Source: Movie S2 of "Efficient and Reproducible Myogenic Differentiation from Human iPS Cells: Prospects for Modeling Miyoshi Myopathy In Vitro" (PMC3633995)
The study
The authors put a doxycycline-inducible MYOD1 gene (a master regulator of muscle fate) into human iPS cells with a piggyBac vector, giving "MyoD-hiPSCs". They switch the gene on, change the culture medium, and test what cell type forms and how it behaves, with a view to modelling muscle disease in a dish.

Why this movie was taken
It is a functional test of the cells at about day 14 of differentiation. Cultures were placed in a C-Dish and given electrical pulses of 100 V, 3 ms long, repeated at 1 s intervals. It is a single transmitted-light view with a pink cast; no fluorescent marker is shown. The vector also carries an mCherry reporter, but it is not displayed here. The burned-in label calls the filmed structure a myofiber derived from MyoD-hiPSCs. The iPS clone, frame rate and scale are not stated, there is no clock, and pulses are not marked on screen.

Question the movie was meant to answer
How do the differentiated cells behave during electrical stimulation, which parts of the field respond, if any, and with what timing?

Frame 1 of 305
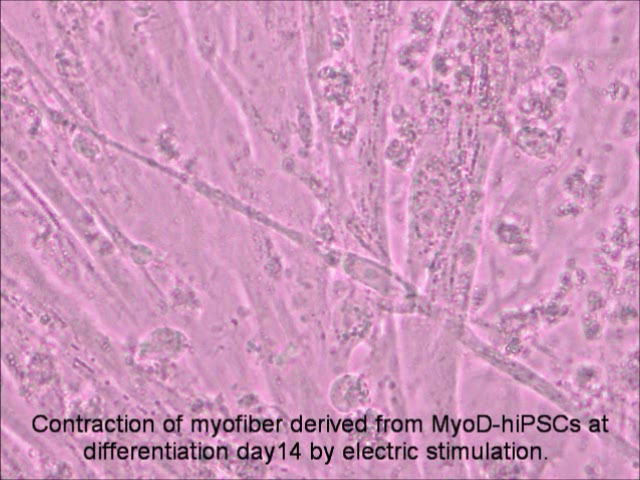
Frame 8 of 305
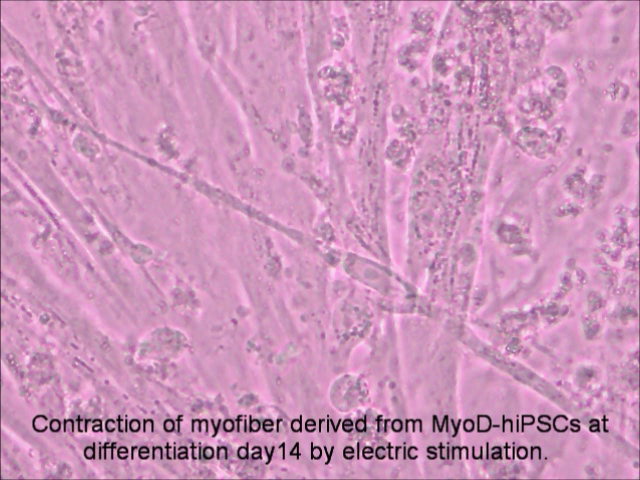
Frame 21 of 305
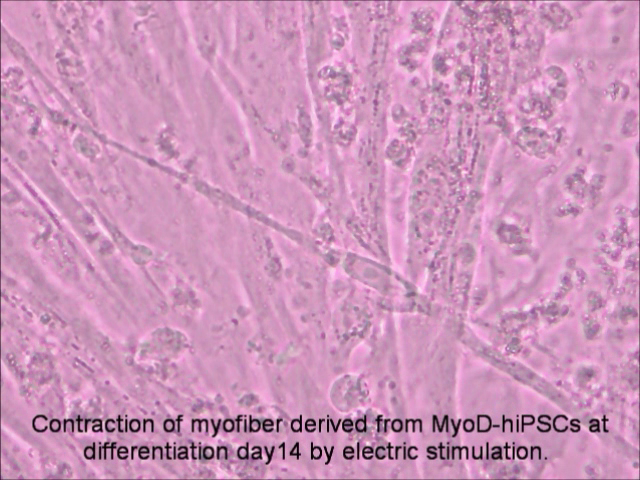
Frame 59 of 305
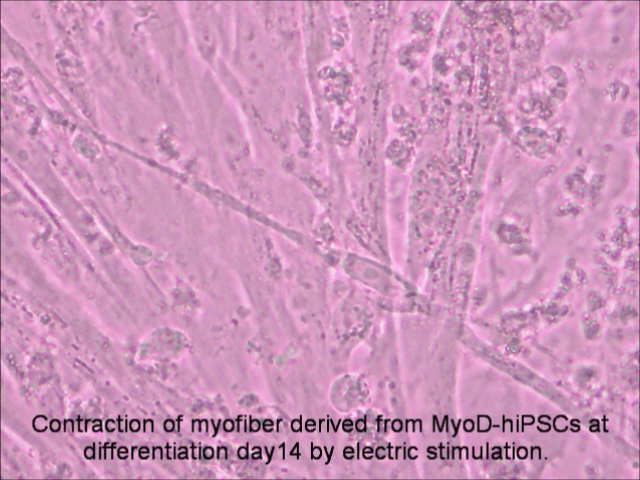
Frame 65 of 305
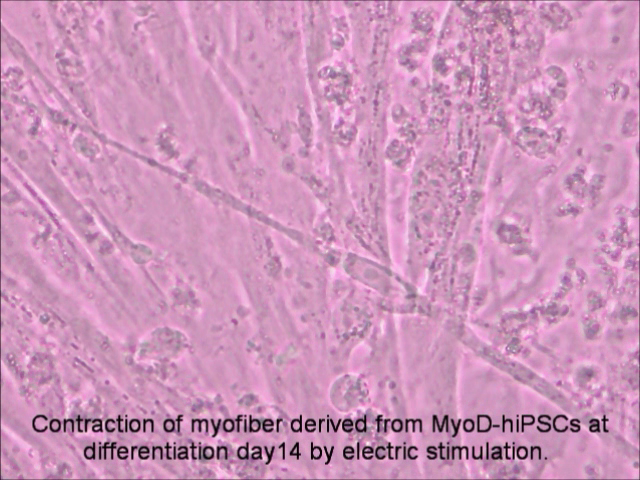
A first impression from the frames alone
One contractile source answers only some twitches (1, 3, 5, 7, 10) while its neighbours answer all of them. Seen: the arm and sheet are pulled strongly on twitches 1, 3, 5, 7 and 10 and hardly at all on 2, 4, 6, 8 and 9. Twitch 11 is cut off. The crossing cells twitch every time at similar amplitude. Inference: the response looks close to all-or-none, which suggests one excitable unit near threshold or recovering slowly (membrane, or calcium store and release channels), in the manner of 2:1 block or alternans. The switch from odd to even twitches argues against a simple effect of alternating pulse polarity. The source itself lies out of view or cannot be distinguished.

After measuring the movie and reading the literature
Some lab-grown muscle cells skip electrical pulses
In one film of human stem-cell-derived muscle pulsed once per second, one group of cells twitched at almost the same size on all ten complete pulses, while a stronger pull from beyond the picture edge came on five of the ten and was almost absent on the other five.

What cannot be tested comes first. The stimulator's polarity, the cells' voltage or calcium, and any repeat are missing, and the cell that pulls lies off screen. The account below is ten pulses in one field.

The movie was taken to show that muscle cells made from human iPS cells twitch when pulsed once a second. They do, but not all equally reliably. The right-hand cells twitch every 29.8 file frames, on 10 of 10 complete pulses, and their size varies by only 6% once capture phase is allowed for.

The slender arm and the sheet around it behave differently. On pulses 1, 3, 5, 7 and 10 the upper-left sheet is drawn towards the top edge by 1.66-2.25 pixels; on 2, 4, 6, 8 and 9 it moves 0.00-0.16. Arm and lower sheet give the same list, with slightly larger remnants on skipped pulses, up to 0.27 pixels. Two tracking methods agree and the burned-in label stays still. In 5 of 5 cases the pull reaches half height 103-140 ms after the pulse grid, so it follows the pulses and is not a free-running beat. The observation is confirmed.

The interpretation is only partly supported. 'One source' is too simple. On 1 of 10 twitches (pulse 5) a second, leftward pull joins, later and slower. Lower-left fibres appear to move by themselves on pulse 9, but this is one event at about twice the noise.

The reason for skipping stays open. The unit never answers two pulses running, which chance gives in 6 of 252 arrangements, a test chosen after seeing the pattern. Slow recovery would fit. Yet pulse 9 failed after a miss on pulse 8, so recovery alone fails. Alternating polarity is a serious rival: the sheet answers 4 of 5 odd and 1 of 5 even pulses, and fibres answering every other stimulus under alternating polarity are known. The main neighbours show no odd/even difference, though fully excited cells need not show one.

The paper says the myotubes 'could contract coincident with electrical pulses'. Figures 4 and 5 and Table S1 hold no contraction trace. The nearest paper opened scores contractions against expected contractions in iPSC myotubes, so incomplete capture is a known kind of result. What remains new is this pattern in one MYOD1-iPSC field: a modest caution that cells in one dish can contract with pulses at very different success rates.

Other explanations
1. Alternating polarity or unequal alternate pulses plus a near-threshold unit: about 33%. For: the top sheet fires on 4 of 5 odd and 1 of 5 even pulses; lower-left fibres move on 4 of 5 odd (the fifth masked) and 1 of 5 even; a lower patch of the right column is larger on 1, 3, 5, 7; PMC4743112 shows fibres answering every other stimulus under alternating polarity. Against: odd-to-even switch at 9-10; main right-hand cells show no odd/even difference (1.02 and 0.98), although a fully excited cell would not show one. Methods does not give polarity.
2. Missing pulses: about 1%. Neighbours respond on 10 of 10.
3. Spontaneous contraction: about 4% for the main pull. Lags span 1.1 file frames; even with a full 4-frame capture interval of spread, chance is about 0.002 (inference). For the extra pull on twitch 5 this stays open: one event cannot show locking.
4. Sampling, compression, focus or stage shift: about 2%. Alternate pulses are sampled at different phases, but the pull lasts about 6 captures; label stays still; two methods agree.
5. Mechanical gating by slipping or blocked attachment: about 10%. The source is unseen; near-zero motion on skips and smooth return fit poorly.

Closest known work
Nearest: PMC7459299 (passages read). Day-14 iPSC myotubes paced at 0.3-4 Hz; 'contraction synchrony' is contractions divided by expected contractions, lower in SOD1-mutant myotubes. Same: skipped contractions in paced human iPSC myotubes. Differs: no two-level, near-alternate pattern in the passages read; wild type reported consistent.
PMC4743112 (passages read): adult mouse fibres with compromised excitability respond at a given end to every other stimulus under alternating polarity, beside uniformly responding fibres. Differs: adult mouse, known polarity, strict alternation, graded local response.
PMC7712960 (passages read): iPSC myotubes synchronous at 0.33-1 Hz; fidelity is an explicit readout.
PMC3534077 (passages read): C2C12 at 1 Hz, 3 ms; about 80% contract, in time with pulses.
PMC6695424 (abstract only): human myotubes often respond poorly.
Left as new: only the pattern in this one MYOD1-iPSC field, 5 of 10 pulses, never consecutive, beside neighbours at 10 of 10.

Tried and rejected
Drift, compression and focus: rejected. Sampling alias: real for fast-cell peak heights, cannot hide a six-capture pull; an unaliased template fit was then run. Missing pulses: rejected by neighbours. Spontaneous rhythm: rejected for the main pull only. Single source for twitch 5: rejected by direction, later start and slow decay. Fast cells weakening when the left pulls: junction values of 0.49 against 0.82 px came from baseline placement; the template fit gives 1.06 against 0.94. Template fit on raw lower-left motion was dominated by twitch 5 and is not used. A phase-correlation attempt failed on a library option, and a wider flow sweep returned no output; checks replace them.

